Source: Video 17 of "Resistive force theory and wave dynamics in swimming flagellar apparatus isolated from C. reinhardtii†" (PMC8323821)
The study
The authors isolate the flagellar apparatus (two flagella still joined at their basal ends, without the cell) from a wall-less Chlamydomonas reinhardtii strain (SAG 83.81), reactivate it with ATP, film it at high speed, and study its beating, the coupling between the flagella and its swimming.

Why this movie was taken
It is one of several recordings of individual apparatus moving freely in a 100 µm deep, casein-blocked glass chamber. Single-panel, greyscale phase contrast; no fluorescent marker. The paper says the basal body appears as a bright sphere in its intensity-inverted, background-subtracted images; flagella are about 10 µm long. The printed clock runs from 0 to 3941 msec; many frames are repeats, so distinct images are about 8 ms apart. Recording in the paper is at 1000 frames per second. Scale bar 5 µm.

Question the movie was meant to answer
How do the apparatus and its flagella move over time when free near a glass surface, and does the motion stay in the focal plane?

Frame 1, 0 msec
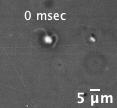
The system is a pair of flagella cut free from a *Chlamydomonas* cell but still joined at their basal bodies. Each axoneme is a cylinder of nine doublet microtubules around a central pair. Dyneins on the doublets use the added ATP to slide neighbouring doublets, and the axoneme's structural links turn that sliding into bends that, in reactivated axonemes, travel from base to tip. In the living cell the two flagella usually beat as a breaststroke, coupled partly through the distal striated fibre between the basal bodies. With the cell body gone, the recording tests how the pair moves and turns when only its own waves and the fluid's drag act on it, and whether it stays in focus near the glass.

Here both flagella are bent and visible. One leaves the bright basal region and arches outward. The other hooks back around the opposite side, so the bends are roughly mirror-like, as in a breaststroke, although one frame cannot show beating or phase. Both look in focus along much of their length, which suggests they lie near the focal plane. The basal sphere, about 3.5 µm across, is far larger than basal bodies alone. It probably includes retained cell material, enlarged by phase-contrast blur, and would add drag.

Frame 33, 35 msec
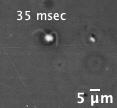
Only one of the joined flagella beats here, so the mirror-like starting pose was not a breaststroke. In the active axoneme, a bend moves outward until only the tip is hooked at 14 msec, extending the flagellum in a recovery-like stroke. The nearly straight axoneme then sweeps back like an oar by 28 msec, and by 35 msec a new sharp bend has formed near its base. One cycle therefore takes roughly 35–40 msec, about 25–30 Hz.

The other flagellum keeps its arc and mostly tilts with the apparatus. Its dyneins or regulatory structures may be damaged, or weak surface contact may hold it back.

Without inertia, drag sets the motion: the basal sphere slips back about 0.7 µm while the bend travels out (0–14 msec), then moves about 1.5 µm opposite the power stroke, for a net advance near 1 µm. The quiet flagellum tilts about 10° one way during the slip and nearly 30° the other way during the sweep, which suggests counter-rotation. Both flagella remain visible, so the motion stays near the focal plane so far.

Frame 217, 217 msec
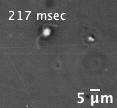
The isolated pair is being steered in a curve by its one working flagellum. Over about five beats the quiet flagellum swings roughly 80° around the basal sphere, keeping much of its arc, so the joined structure turns almost as one body. The turn runs opposite to the active flagellum's power stroke, which supports counter-rotation: without a beating partner, the torque of each stroke goes unbalanced, and each cycle leaves about 16° of net turn.

The active axoneme takes similar poses at 91 and 126 msec, and again at 182 and 217 msec, each time slightly earlier in the beat by the second view. A cycle a little longer than 35 msec, near 37 msec, therefore fits, and the dyneins are probably cycling steadily. The sphere has advanced about 3 µm, or 0.6 µm per beat; free debris nearby drifted under 1 µm, so most of this is propulsion.

Because the quiet flagellum swings freely, firm attachment to the glass is unlikely, making an internal defect more probable. Both flagella remain traceable, so the turn is mainly in the focal plane.

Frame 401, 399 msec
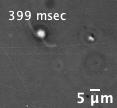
The active axoneme keeps driving the pair round at a steady average rate. The quiet flagellum, its arc largely intact, swings another 80° or so in the same direction, again about 16° per beat over roughly five beats. The sphere ends about 2.9 µm away while nearby debris barely moves, so propulsion and its one-sided torque have held up.

Within a beat the motion is uneven. At 308 msec the active flagellum is extended, as if ready for its power stroke; by 336 msec it is hooked near its base again. Over that gap the sphere jumps about 1.8 µm and the apparatus turns about 28°, nearly twice the per-beat average, so the next recovery probably undoes part of each power stroke. Little net shift from 217 to 308 msec fits this, because those frames catch opposite ends of a cycle.

The pair has now turned about 175° since the start. At this rate it should close a full circle in a little over 0.8 s. Both flagella remain traceable, so the rotation is still mainly in the focal plane.

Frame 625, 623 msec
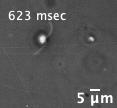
One working axoneme keeps turning the pair at an undiminished rate, so its ATP-driven beating is holding up. The quiet flagellum, still arched, swings a little over 100° in the same sense in 224 ms, roughly 18° per cycle, for about 280° since the start. Here the active flagellum is caught about once per cycle, mostly extended, so its pose alone cannot show beating. But with negligible inertia nothing coasts, so continued turning means the dyneins are still working.

The uneven motion within a beat persists. Two intervals slightly longer than a cycle (434–476 and 546–588 msec) bring the largest turns of the quiet flagellum, about 26–28°, and the largest sphere shifts, while the active flagellum turns less. The extra milliseconds probably include part of a power stroke, when the active axoneme sweeps against the body's rotation.

The sphere ends about 2.9 µm away, moving toward its flagellar side as in a forward-swimming cell. Both flagella remain traceable, so motion stays mainly in plane.

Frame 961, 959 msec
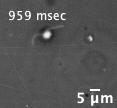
The active axoneme has now driven the joined pair through its first full turn with no sign of losing power. The quiet flagellum swings another 140–145° in 336 ms, bringing the total to about 425°. It closed the circle at about 805 msec, close to the predicted 0.8 s or so. Views 56 ms apart catch the active flagellum alternately extended and tightly hooked, as expected if each gap spans one and a half cycles of about 37 ms. Dynein cycling is therefore still near 27 Hz.

Gaps from hooked to extended, which add the start of the power stroke, turn the pair about 30–35°; the reverse gaps give only 10–20°. This supports a torque concentrated in the power stroke. The sphere ends only about 3.2 µm away because its path curves.

The quiet axoneme keeps the same sense of curvature throughout. Isolated *Chlamydomonas* axonemes are known to carry a static bend [PMC4924999], so its arc may be that bend without the travelling wave. Both flagella stay traceable through the full circle, so the motion remains mainly in plane.

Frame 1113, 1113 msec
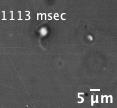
The active axoneme keeps a steady rhythm and turns the pair another 60° or so in 154 msec, for about 490° in total. It is similarly extended at 959 and 1036 msec, hooked over the sphere at 1008 and again at 1085 msec, and upright at 987 and 1064 msec. These repeats 77 msec apart fit two cycles of about 38 msec (26 Hz) and about 15° per beat, so there is no sign of ATP or dynein activity running down.

The turn is again uneven. Gaps from extended to upright, which probably span bend formation and recovery, leave the quiet flagellum almost unturned. Gaps from hooked to extended turn it about 24° and shift the sphere 1.3–1.5 µm, supporting strong forcing early in the power stroke. The sphere nets about 2.4 µm.

At 1106 msec the active flagellum trails back across the sphere's side, so at 1113 msec it should be starting a new basal bend. It is then barely visible, probably because it lies folded close against the sphere, within its halo and partly beneath the clock label. The quiet one keeps its arc and stays traceable, so there is no clear sign of tilting out of plane.

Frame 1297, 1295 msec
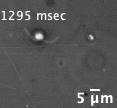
The active axoneme turns the joined pair another 80° or so in 182 msec, about 16° per beat and nearly 1.6 turns since the start. The quiet flagellum swings round still arched, so ATP-driven sliding in its partner shows no sign of running down.

Successive views fall slightly short of a full 37–38 msec cycle and catch the beat progressively earlier: straight at 1141 and 1176 msec, extended with a hooked tip at 1204, tightly bent at 1232 and 1267, then straight again at 1295. The true order is therefore the reverse, from hook to extension to straight sweep, matching the first cycle.

From 1176 to 1204 msec, which probably spans bend formation and recovery, the pair turns back a few degrees and the sphere slips about 0.5 µm. From 1232 to 1267, nearly a whole cycle, it turns about 30° and the sphere moves about 1.5 µm. This again places most torque in the power stroke.

The active flagellum is traceable again, so its disappearance at 1113 msec was not lasting defocus, and both still lie mainly in plane.

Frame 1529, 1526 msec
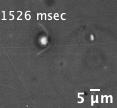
The active axoneme keeps an almost clock-like rhythm and carries the pair to about 1.85 turns. It is nearly straight at 1295, 1372, 1449 and 1526 msec and curled back beside the sphere at 1337, 1414 and 1491. These 77 msec repeats again fit two cycles of about 38 msec, so ATP-driven sliding shows no decline over some six beats. Curled poses come 42 msec after straight ones, slightly more than a cycle. The straight axoneme therefore probably forms its new basal bend within about 4 msec, a fast switch in which dyneins are active.

Seen about once per beat, the quiet flagellum turns another 100° or so, roughly 16–17° per beat, and the sphere advances about 3.2 µm toward its flagellar side. The mirror-like pose at 1526 msec is again one moment in a one-sided beat. The quiet arc looks flatter there, perhaps from passive flexing or masking by the sphere's halo. Both flagella remain traceable, so the motion stays mainly in plane.

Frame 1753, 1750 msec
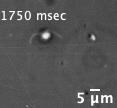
The active axoneme has now carried the joined pair through just over two full turns (about 2.1). The quiet flagellum swings roughly another 100° in 224 msec (about six beats, 16–17° each), and the second circle, closed near 1650 msec, takes about as long as the first. ATP supply and dynein cycling therefore show no sign of fading. The sphere ends about 2.8 µm away, again curving toward its flagellar side.

The active flagellum is caught about once per beat, late in or just after its power stroke. After each 42 msec gap (1568 and 1680 msec) it has a sharper bend near its base, and after the following 35 msec gaps it looks straighter, until at 1750 it arches outward. This is a cycle near 38 msec sampled slightly late or early, not one slow unbending, and it supports a rapid switch to a new basal bend.

The quiet flagellum is clearly arched again by 1568, so its flatter look at 1526 was temporary, through masking or passive flexing. Both flagella remain traceable, so the motion stays mainly in plane.

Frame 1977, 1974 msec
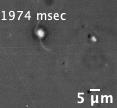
The active axoneme turns the joined pair by nearly another 100° in 224 msec, again about 16° per beat, for roughly 2.4 turns in all. Caught about once per cycle, it keeps a bend near its base and trails back beside the sphere, late in its power stroke, so it seems nearly still relative to its partner. This phase-matched pose fits a steady 37–38 msec cycle. The continuing turn, not the pose, shows that dyneins are still driving strokes. The sphere advances about 2.9 µm toward its flagellar side while nearby debris drifts under 1 µm the other way.

The quiet flagellum again turns most in the 42 msec gaps: about 28° from 1785 to 1827 msec and 22° from 1897 to 1939, against 10–20° in the 35 msec gaps. The extra milliseconds therefore probably still add power stroke. Its tip curls more at 1939 and opens by 1974, without a clear base-to-tip wave; passive bending by the flow is likely. The quiet flagellum stays traceable; the clock label partly hides the active tip. Nothing clearly indicates tilting out of plane.

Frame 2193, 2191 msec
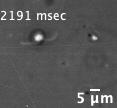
The active axoneme keeps driving the pair round, now about 2.65 turns in all. The quiet flagellum swings another 80° or so in 217 msec, or 13–14° per beat. That is slightly less than before, but not clear evidence of weakening dyneins. From 2051 to 2191 msec, views 35 msec apart fall just short of a 37–38 msec cycle, so each catches the beat a little earlier. Relative to its partner, the active flagellum changes from lying alongside the sphere to reaching straight out sideways, which is the power stroke in reverse order. The interval therefore ends mid-stroke, probably before the last of that beat's turn.

The sphere advances about 2.4 µm toward its flagellar side. The quiet flagellum's curvature varies, being sharp midway at 2009 msec and nearer the tip by 2156. Flow or masking by the halo may explain this, though weak residual activity is possible. Both flagella remain traceable, mainly in plane.

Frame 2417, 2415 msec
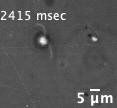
The active axoneme is still driving the pair round, and the slightly smaller turn in the last interval now looks like sampling rather than weakening dyneins. The arched quiet flagellum swings about 92° in 224 msec, back to roughly 15–16° per beat, for about 2.9 turns in all. The active flagellum stands at nearly the same angle to its partner at 2191 and 2415 msec. If six beats separate them, the cycle is about 37 msec (27 Hz), unchanged since the start.

The 42 msec gaps (2226–2268 and 2338–2380) again give the largest turns of the quiet flagellum, about 25°, while the active one barely shifts. In the shorter gaps it turns further than its partner. The extra milliseconds therefore probably add power stroke, in which the active flagellum sweeps against the body's rotation.

The sphere advances about 2.7 µm, its path curving toward its flagellar side. The quiet arc keeps its sense of curvature and shows no clear travelling wave. Both flagella remain traceable, mainly in plane.

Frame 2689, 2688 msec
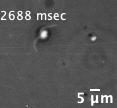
The active axoneme is still beating steadily, and it has now carried the joined pair through about three and a quarter turns. Each view falls slightly later in the beat than the last, so the series rebuilds one stroke in true order. The flagellum is straight after sweeping (2415 msec) and bends sharply at its base (2464–2506). The bend then moves outward (2555–2597) and the flagellum straightens into its next sweep by 2646. If six beats separate 2415 from the similar pose at 2646, the cycle is about 38 msec (26 Hz), with no sign of dyneins slowing.

The quiet flagellum swings about 135°. It does not turn forward from 2506 to 2555, when the extra 11 msec adds recovery, and the sphere slips back about 0.5 µm. It turns more than 40° from 2597 to 2646, when power stroke is added, and the sphere jumps about 1.7 µm. Recovery thus probably undoes part of each stroke.

The quiet arc flexes but shows no wave in step with its partner's beat. Both flagella remain mainly in plane.

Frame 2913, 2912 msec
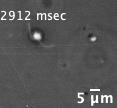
The active axoneme keeps beating and turning the joined pair, which has now made about three and a half turns. The quiet flagellum swings roughly 85° in 224 msec, about 14° per beat. That is slightly less than average but within earlier variation, so it does not show dyneins weakening. The active flagellum is caught late in its power stroke, trailing beside the sphere. After each 42 msec gap (2765 and 2877) it has swept further back, against the body's rotation, with a sharper bend near its base. The 35 msec gaps then catch it slightly earlier and, by 2835 and 2912, nearly straight. This again fits a 37–38 msec cycle.

The sphere moves about 1.0–1.1 µm in each 42 msec gap but only 0.3–0.7 µm in the shorter ones, as expected if the extra milliseconds add thrust. It ends about 3.5 µm away, curving toward its flagellar side, while nearby debris drifts under 1 µm.

The quiet arc looks sharper in some views, such as 2723, than in others, but the changes come and go without a clear travelling wave, so passive flexing remains likely. Both flagella stay traceable, mainly in plane.

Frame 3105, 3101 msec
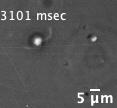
The active axoneme completes about five more beats and turns the joined pair by roughly 75°, about 15° per beat, for about 3.7 turns in all. The slightly smaller turn in the last interval was therefore not the start of a decline.

Each view now falls earlier in the beat, so the frames run through one cycle backwards. The active flagellum trails beside the sphere (2912 and 2947 msec), reaches outward (2975 and 3010), curls into a hook and then a tight loop (3038 and 3073), and trails again by 3101. Five beats in 189 msec give a cycle near 38 msec.

Going from trailing to reaching outward in 28 msec (2947–2975) misses most of a power stroke: the pair turns back slightly and the sphere slips about 0.8 µm. Going from loop to trailing (3073–3101), also 28 msec, includes one: the pair turns about 30° and the sphere jumps about 1.5 µm. Equal times with opposite results are the clearest evidence yet that recovery undoes part of each stroke. The sphere nets about 2.6 µm, and both flagella remain mainly in plane.

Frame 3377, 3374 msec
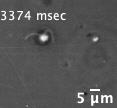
The active axoneme keeps its rhythm and turns the joined pair another 135° or so, for about 4.1 turns in all. Each view falls slightly later in the beat than the last, so the series shows one full cycle in true order. The flagellum trails beside the sphere (3101 msec), bends tightly near its base (3150), carries that bend outward as a hook (3192), extends (3241–3283), then trails again (3332). If six beats separate the trailing poses, the cycle is 38–39 msec (26 Hz), so dynein cycling has not clearly slowed. By 3374 the next basal bend is forming.

From 3101 to 3150, the extra bend formation adds almost no net turn or advance. From 3283 to 3332, also 49 msec, the extra power stroke brings nearly 40° and 1.3 µm. The turn averages 19° per beat here, partly because the interval ends after an extra power stroke, so it need not mean stronger beating.

The sphere nets about 3.5 µm. The quiet arc tightens by 3283 and opens by 3374, probably flexing passively. Both flagella remain mainly in plane.

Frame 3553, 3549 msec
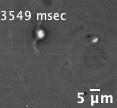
The active axoneme completes four to five more beats and carries the joined pair to about 4.3 turns. The quiet flagellum swings about 80° in 175 msec, or 17° per beat. Four circles, closed near 3310 msec, average 0.83 s each against 0.8 s for the first, so ATP-driven dynein cycling has held its output.

Gaps of 28 msec again replay the stroke backwards: trailing (3402 and 3437 msec), reaching outward (3465), hooked (3493), tightly bent near the base (3521), then almost straight again (3549). If four beats separate 3402 from the similar pose at 3549, the cycle is about 37 msec.

From 3437 to 3465, which misses much of a power stroke, the pair hardly turns and the sphere ends about 0.3 µm away without advancing. From 3493 to 3521, which probably skips recovery instead, it turns about 30° and advances 1.3 µm. This repeats the earlier equal-time contrast.

The sphere nets about 2.5 µm toward its flagellar side. The active flagellum looks fainter at 3465, where it reaches toward the clock label, but is clearly traceable again from 3472 to 3479, so this gives no evidence of lasting tilt.

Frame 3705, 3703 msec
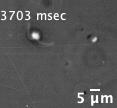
The active axoneme completes four more beats and carries the joined pair to about four and a half turns. Its trailing pose returns at 3549, 3626 and 3703 msec, its outward extension at 3577 and 3654, and its hook at 3605 and 3682. These 77 msec repeats mean two cycles of about 38 msec (26 Hz), so ATP-driven sliding still shows no decline.

The 21 msec gaps, from hooked to trailing, isolate late recovery plus the power stroke. In each, the quiet flagellum swings about 32–36° and the sphere jumps 1.7–2 µm. Yet the whole interval nets only about 70–75°, or 18° per beat, and 2.8 µm. If the beat is steady, basal bend formation and early recovery must therefore turn the pair back by about 15°, undoing nearly half of the forward turn.

The quiet axoneme bends more sharply midway after 3605 and opens by 3703, probably flexing passively in the flow, though weak residual activity remains possible. The active one is clear at 3605 and 3654, so both stay mainly in plane.

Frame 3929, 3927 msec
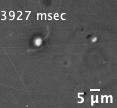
The single working axoneme finishes the recording still beating at full pace, with no sign of failing ATP supply or dynein cycling. Over about six cycles, the quiet flagellum swings roughly 85° in the same sense, about 14° per beat, for about four and three-quarter turns in 3.9 s. That is 0.83 s per circle, close to the first circle's 0.8 s.

The active flagellum is caught near the end of its sweep. After the 42 msec gaps (3780 and 3892 msec) it has a sharper bend near its base, and the quiet one has turned about 14° and 20°. The shorter gaps range from 6° to 18° and catch the active flagellum straighter, as expected for a 37–38 msec cycle. The mirror-like pose at 3815 is again only one phase of a one-sided beat.

The sphere advances about 3.4 µm toward its flagellar side, far more than nearby debris. The quiet arc varies a little between views but stays bent at 3850 and 3927, with no clear travelling wave, so passive flexing remains likely. Both flagella stay traceable, so motion has remained mainly in plane, although slight tilting cannot be excluded.

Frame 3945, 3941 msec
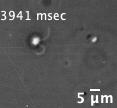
The active axoneme enters recovery and pushes the joined pair backward, showing the reversal step by step as in the first beat. The flagellum trails beside the sphere at 3927 msec. It bends sharply near its base by 3934, and by 3941 that bend has moved outward into a hook, as expected when the region of active dynein sliding shifts along the doublets.

The sphere slips about 1.4 µm, mainly away from its flagellar side, in 14 msec, and the quiet flagellum turns back roughly 15°, matching the estimate at 3703 msec. Over the whole recording the forward jumps average about 1.7 µm and the slips about 1.1 µm along the swimming direction. With negligible inertia, each beat gains only that difference, near 0.6 µm, probably because the folded flagellum meets less opposing drag than the straight, sweeping one.

The quiet flagellum keeps its arc and turns with its base, with no travelling wave. The movie ends with both flagella traceable and the one-sided beat still running, mainly in plane.

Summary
Two *Chlamydomonas* flagella, still joined at their bases, are driven by only one of the pair. Dyneins in that axoneme use ATP to slide doublet microtubules, making a cilium-like beat. A bend forms near the base, travels outward during recovery, and the nearly straight flagellum then sweeps back (first cycle, 0–35 msec). The cycle stays near 37.5 msec (26.7 Hz) over about 105 beats, with no sign of failing ATP supply.

The partner keeps an arc and swings with the sphere. Unbalanced torque therefore turns the pair about 16° per beat: one circle by about 0.8 s, two by 1650 msec, four by about 3310, and about four and three-quarters at the end. The sphere runs round circles of about 2 µm radius, moving toward its flagellar side and netting about 0.6 µm per beat, yet it lies only about 6 µm from its start at 3941 msec. Inertia is negligible, so each beat throws the sphere forward about 1.7 µm and turns the pair about 33°, then pulls it back about 1.1 µm and 16° during bend formation and early recovery.

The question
The movie answers the first part clearly: one flagellum beats steadily, the other shows no travelling wave, and the pair turns in tight circles with net forward propulsion. The active flagellum's cycle shows directly at 0–35 and 3927–3941 msec; the views at 0, 959, 1974, 3101 and 3941 show the changing orientation.

The focal-plane answer is nearly as clear. Both flagella remain traceable through every turn apart from short moments in the sphere's halo or under the clock label (such as 1113 msec), and the sphere's size and the quiet flagellum's contrast show no lasting change. No switch from planar to three-dimensional swimming is visible. The motion fits the paper's Video 19, a pair swimming effectively in two dimensions with only one active flagellum, better than Video 17, which is described as switching from 2D to 3D. Slight tilt cannot be excluded, and height above the glass was not measured. With one flagellum quiet, this apparatus says little about coupling between two beating flagella.

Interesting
1. Only one flagellum beats throughout. The other may be damaged or selectively inhibited; the two flagella are known to differ in sensitivity to submicromolar calcium in cell models and isolated axonemes [PMC3973360]. I am confident of the asymmetry, not its cause. Test many pairs across buffered calcium levels, then identify the older and younger basal bodies by rootlet staining.

2. The quiet axoneme stays curved and swings almost as a rigid arm: its base and tip swing by equal angles, and its bend changes by only a few degrees within each beat, flattest at the end of the power stroke. That fits its known static bend flexing passively in the flow better than a second, weak beat. Track its curvature at the full 1000 frames per second and higher magnification, and compare with vanadate-inhibited axonemes exposed to similar flow.

3. One-sided beating need not mean circling. A uniflagellate *Chlamydomonas* mutant also rotates with little translation [PMC12053360], but another recording from this paper shows a pair with one inactive flagellum swimming about 45 µm along a nearly straight path in a similar time. That pair has a smaller sphere and a straighter idle flagellum held in front. Arc shape, the angle between the flagella, or sphere drag could decide between the two; which one does is a guess. Feed traced shapes into a resistive-force model and vary each in turn.

